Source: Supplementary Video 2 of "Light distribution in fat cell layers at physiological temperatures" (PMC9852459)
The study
The authors model and measure how light travels through layers of fat cells, using simulations, optical coherence tomography of human and porcine fat slices, and microscopy of abdominal fat in living, anaesthetised white male rats.

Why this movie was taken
It appears to belong to the in vivo rat microscopy. Abdominal fat was drawn out by laparotomy onto a steel surface and filmed in back-reflected light with a monochrome camera and a 10x objective (NA 0.25). There is one grey panel and no fluorescent label; brightness is light returned from the tissue. Light sources in the study were white light, a 517 nm green LED and a 632.8 nm He-Ne laser. Some recordings involved hot saline (50 °C), pressing with a 200 µm fibre tip, or the optical clearing agent PEG-300. The caption does not say which light source or treatment, if any, applies here. Videos were recorded at 25 frames per second; no clock or scale bar is visible in the frames supplied.

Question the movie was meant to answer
How does light returned from living fat tissue look, and does its pattern or the visibility of structures change during the recording?

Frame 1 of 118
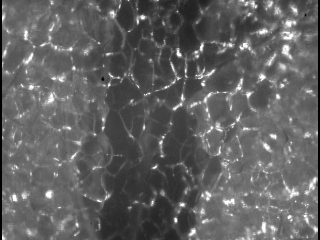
This is living white fat from a rat's abdomen, a packing of adipocytes each filled almost entirely by one lipid droplet, with cytoplasm and nucleus squeezed into a thin rim. Between the cells lie watery interstitial fluid, collagen and, in living fat generally, a dense capillary network. The droplet stores triglyceride and releases it as fatty acids, and the capillaries carry that traffic. Nothing is labelled, so contrast comes from structure: lipid has a higher refractive index than the watery rim, so each droplet passes light like a small lens, while boundaries reflect and scatter it. The recording tests whether this pattern holds or shifts, as heat, pressure or a clearing agent might make it do.

At the start the tissue looks intact. Adipocytes press into rounded polygons with dim interiors, outlined by bright, broken lines that are strongest at junctions where several cells meet. The beading probably reflects patches of membrane or matrix facing the lens, though blood cells in capillaries could contribute; one frame cannot show flow. A darker band crosses between brighter flanks, with cell outlines still sharp over it. There, less light returns from deeper tissue, perhaps because a blood-filled vessel absorbs it or because the fat is thinner.

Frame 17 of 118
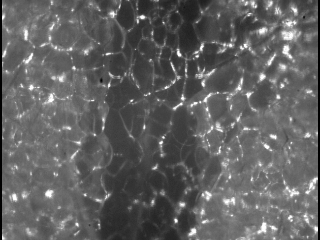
Over about half a second (at 25 recorded frames per second), the fat rocks gently under the lens while keeping its architecture: the same adipocytes meet at the same junctions, and the dark band keeps its width. Dark specks, probably dust in the optics, shift against the steady tissue, come back and shift again, so the movie was probably aligned to the fat and hides most of this motion. None of the adipocytes visibly swells, shrinks or ruptures, so the lipid droplets are probably still intact.

The light returned from between the cells varies as the fat rocks. Beads along several adipocyte borders lengthen, break up or brighten and then change again, and walls low in the dark band soften while those in the upper left hold or sharpen slightly. A boundary tilting through the focal plane would do this. Blood cells passing through capillaries squeezed between adipocytes could also make borders glint, but the beads stay at fixed places and none travels along a wall. Slow or hidden flow remains possible.

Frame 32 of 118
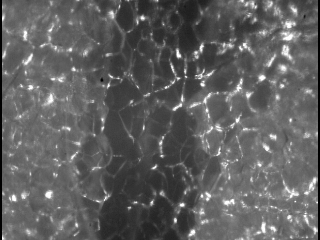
The fat keeps being moved slightly through the plane of focus, while the adipocytes themselves stay unchanged. Cell outlines in the upper left soften and partly fade, yet walls low in the dark band become more continuous and a beaded line sharpens in the lower right flank. Heating or clearing would more likely shift the contrast progressively, whereas here much of the earlier pattern returns about midway, as the dust-like specks again swing out against the tissue, and then softens as they swing back. The swings so far come at fairly even intervals, a little over a third of a second apart. Breathing or the arterial pulse could lift and tilt the exposed fat this way.

Many beads reappear at the same places along the walls, which suggests fixed reflectors, such as curved membrane or collagen between cells, and argues against passing blood cells as the source of the flicker. Some capillary flow could still be hidden beneath this motion. The same adipocytes keep their shapes and contacts, with no visible rupture or lasting clearing.

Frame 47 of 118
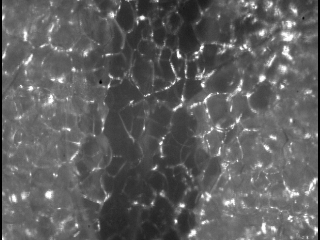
The adipocytes stay structurally unchanged while the fat seems to shift slightly through focus again, now bringing different walls into view. Rounded outlines in the upper left, soft at the last note, sharpen, as does the margin of a large cell on the right edge of the dark band. Meanwhile, thin branching lines across a cell on the band's left edge fade, and walls low in the band soften. Gains in one place with losses in another fit a small tilt or lift better than heating or clearing, which should push contrast one way.

The lines that come and go inside larger outlines probably belong to adipocytes stacked at other depths, seen through transparent lipid. Two widely separated dark specks drift together by about the same amount, so they are probably dust in the optics, with the fat moving beneath. Bright junctions and bead positions persist, again favouring fixed reflectors over blood flow.

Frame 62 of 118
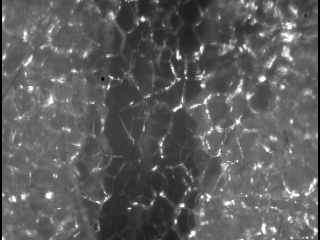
The fat's motion now looks clearly cyclic. Cell borders along the right edge of the dark band lose definition, regain nearly their starting appearance about midway, then soften again. A wall there shows two parallel bright streaks, blurs into one patch, resolves into two streaks again and blurs once more. By the end the upper-left outlines are soft and walls low in the band are more continuous, much as two notes ago.

The drift of the dust-like specks against the fat reverses roughly in step with these changes, so sideways movement and focus seem coupled. One cycle takes a little over a third of a second at the stated frame rate, which fits breathing or pulse rocking the exposed fat better than heating or clearing. I can't choose between breathing and pulse.

Beneath the rocking there is a slower trend. Walls low in the band are now sharper than at the start, and the light returned by the whole field is about 4% lower, so a gradual tilt or focus drift is probable and fading illumination possible. Adipocyte shapes and contacts persist, with no sign of rupture.

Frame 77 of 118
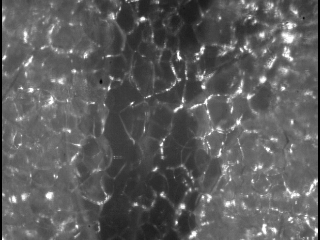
The fat rocks through another cycle of position and focus, and its adipocytes come out unchanged. Rounded outlines in the upper left sharpen, while fine lines across the cell on the dark band's left edge fade, as they did two notes ago. A short beaded wall segment beside that cell weakens early, returns and weakens again, splitting into two faint rows at the end.

The dust-like specks shift against the fat in the same order, so one rocking motion probably explains both. From one outward swing to the next takes about 0.36 seconds, or roughly 170 cycles a minute, if the camera ran at 25 frames per second. In other anaesthetised rats a breath took about 0.9 seconds (PMC11979124) and mean heart rates during surgical anaesthesia ran from about 210 to 400 a minute (PMC4363998), so the rate here fits neither neatly. Rapid breathing, a slowed heart or a wrong frame rate could account for that.

Bright junctions on the right flank flicker in shape but keep their places, which again favours fixed reflectors over travelling blood cells. There is no droplet rupture or cumulative brightening; the returned light has instead dimmed slightly further.

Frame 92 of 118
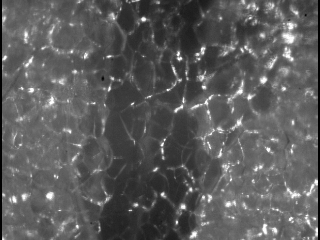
The fat goes through another rocking cycle, and its adipocytes again end unchanged. One bright wall at the top of the right band edge shows this well: it is a solid rod at first, breaks into separate spots about midway, becomes solid again, then breaks up at the end. A narrow dark streak between adipocytes on the right flank is clearer in those same two broken phases. It could be a small vessel or a fold, but I can't see blood moving in it. Blood cells would not be expected to restore the same pattern twice, so a tilting fixed boundary is the better explanation.

The dust-like specks start displaced, jump back against the fat within a frame or two, stay near that position, then swing out again more gradually and snap back at the end. The wall is solid around each displaced phase and broken near the rest position. The two swings are about 0.4 seconds apart at 25 frames per second. That rate should sample a rat's pulse adequately, so undersampling would need frames lost in recording; both pulse and breathing remain possible. I see no progressive brightening or rupture.

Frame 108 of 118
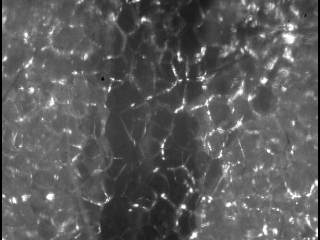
The fat is still rocking, and its adipocytes keep their shapes and contacts. By the end, the bright wall at the top of the dark band's right edge is more continuous again. Below it, a row of beads linking two junctions strengthens and a wall fragment opens into a rounded outline. Both partly revert near frame 103, then return, as expected if fixed boundaries are moving in and out of focus rather than blood cells passing.

The dust-like specks sit in almost the same place against the fat at both ends, though the walls in focus differ, so sideways shift and focus are only loosely tied; tilt or depth probably lags slightly, on top of slow drift. As in the last cycle, the specks swing out over several frames, hold until frame 103 and snap back by the next frame. The swing comes about 0.4 seconds after the previous one, so the rocking may have slowed a little since the start.

Walls low in the band are about 30% sharper than at the start while upper ones are slightly softer, and the returned light is about 7% lower. That fits a slow tilt, perhaps with fading illumination. No progressive brightening or rupture appears.

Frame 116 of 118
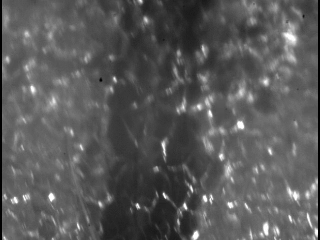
The fat makes a sudden, larger movement at the end of this interval, quite unlike its earlier gentle rocking. Up to frame 114 the adipocytes change focus only mildly, though the sideways swing at that frame is the largest yet. In frame 115 walls across the upper field are already clearly softer, and one frame later most outlines dissolve and the bright reflectors spread into blobs or short, slanted streaks.

The dust-like specks stay crisp, so the tissue has probably shifted relative to the focal plane, with some sideways motion during the exposure. Walls low in the dark band remain traceable while those above are largely lost, which suggests the fat tilted as well as moved. A deep breath, a muscle twitch, refocusing or a disturbance of the preparation or stage could do this; I see no fibre tip or fluid front.

The adipocytes have probably not ruptured or cleared: major junction reflectors, a dim cell on the right flank and the dark band keep their arrangement. This blurred frame cannot rule out subtler damage.

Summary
White adipocytes store triglyceride in one large droplet and exchange fatty acids with capillaries between them. Here, unlabelled adipocytes appear as dim polygons because light returns mainly from their borders and junctions, while their lipid interiors send back little.

The file holds about 98 different images, because roughly every sixth frame repeats the one before. At 25 recorded frames per second that is about 3.9 seconds. Throughout, the same adipocytes keep their shapes and contacts. The fat rocks gently and regularly until about 3.8 seconds, once every 0.36 seconds on average (roughly 170 a minute), perhaps slowing slightly from 0.34 to 0.42 seconds. As it rocks, upper walls sharpen while walls low in the dark band soften, then the reverse, like a see-saw through focus. The rate lies between the breathing and heart rates I found for anaesthetised rats (about 54 breaths a minute in one recording, PMC11979124; mean heart rates of about 210 to 400 during surgical anaesthesia, PMC4363998), so its driver is unresolved. A slow drift adds to it: the low-band walls become about 30% sharper and the upper ones slightly softer. Upper walls blur in frame 115 (3.8 seconds) and most outlines are lost in frame 116 (3.9 seconds). The last two frames repeat frame 116, so no recovery is shown. I saw no droplet rupture or identifiable blood flow.

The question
The movie answers this partly. Frame 1 clearly shows how living fat returns light: beaded bright borders, dim lipid interiors and a darker band between brighter flanks. Visibility does change. Frames 32, 62 and 92 show individual walls softening or sharpening while the main junctions and band persist, and frames 115 and 116 lose most outlines abruptly. Reversals, opposite changes in different places and crisp dust-like specks point to movement through focus rather than a change in tissue optics. One trend is not reversed: returned light falls steadily by about 8% up to frame 115, by similar amounts in the band and the flanks. Fading illumination or stray light, or drift in focus and tilt, are the simpler explanations, but clearing would also reduce returned light and cannot be excluded. Without a known treatment, light source or control, the movie cannot test heat, pressure or PEG-300.

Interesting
First, the borders are beaded, and the beads stay in place, flickering as the fat rocks. In Supplementary Video 3 of the same study, the texture inside dark, vessel-like tracks changes from frame to frame, as moving blood would make it do; nothing here does so comparably. The beads may be curved membrane, collagen or capillary segments facing the lens. I'm confident most are fixed, but unsure what they are. Membrane, collagen and vessel labels, imaged through depth, would identify them.

Second, the dark band persists even in frame 116, with some cell outlines still crossing it. It could be fat over an absorbing vessel, or a thinner region with less scattering beneath. I'm confident it belongs to the tissue, but not of its cause. Comparing green with 632.8 nm light would test for blood, and OCT would measure thickness.

Third, a pale, straight strand in the lower left flank is faint but present from frame 1 and remains traceable in frame 116. It could be a collagen fibre, small vessel or nerve; confidence is low, and its sharpness in frame 116 may partly reflect motion along its length. Second-harmonic imaging, a blood tracer and nerve staining could distinguish these.

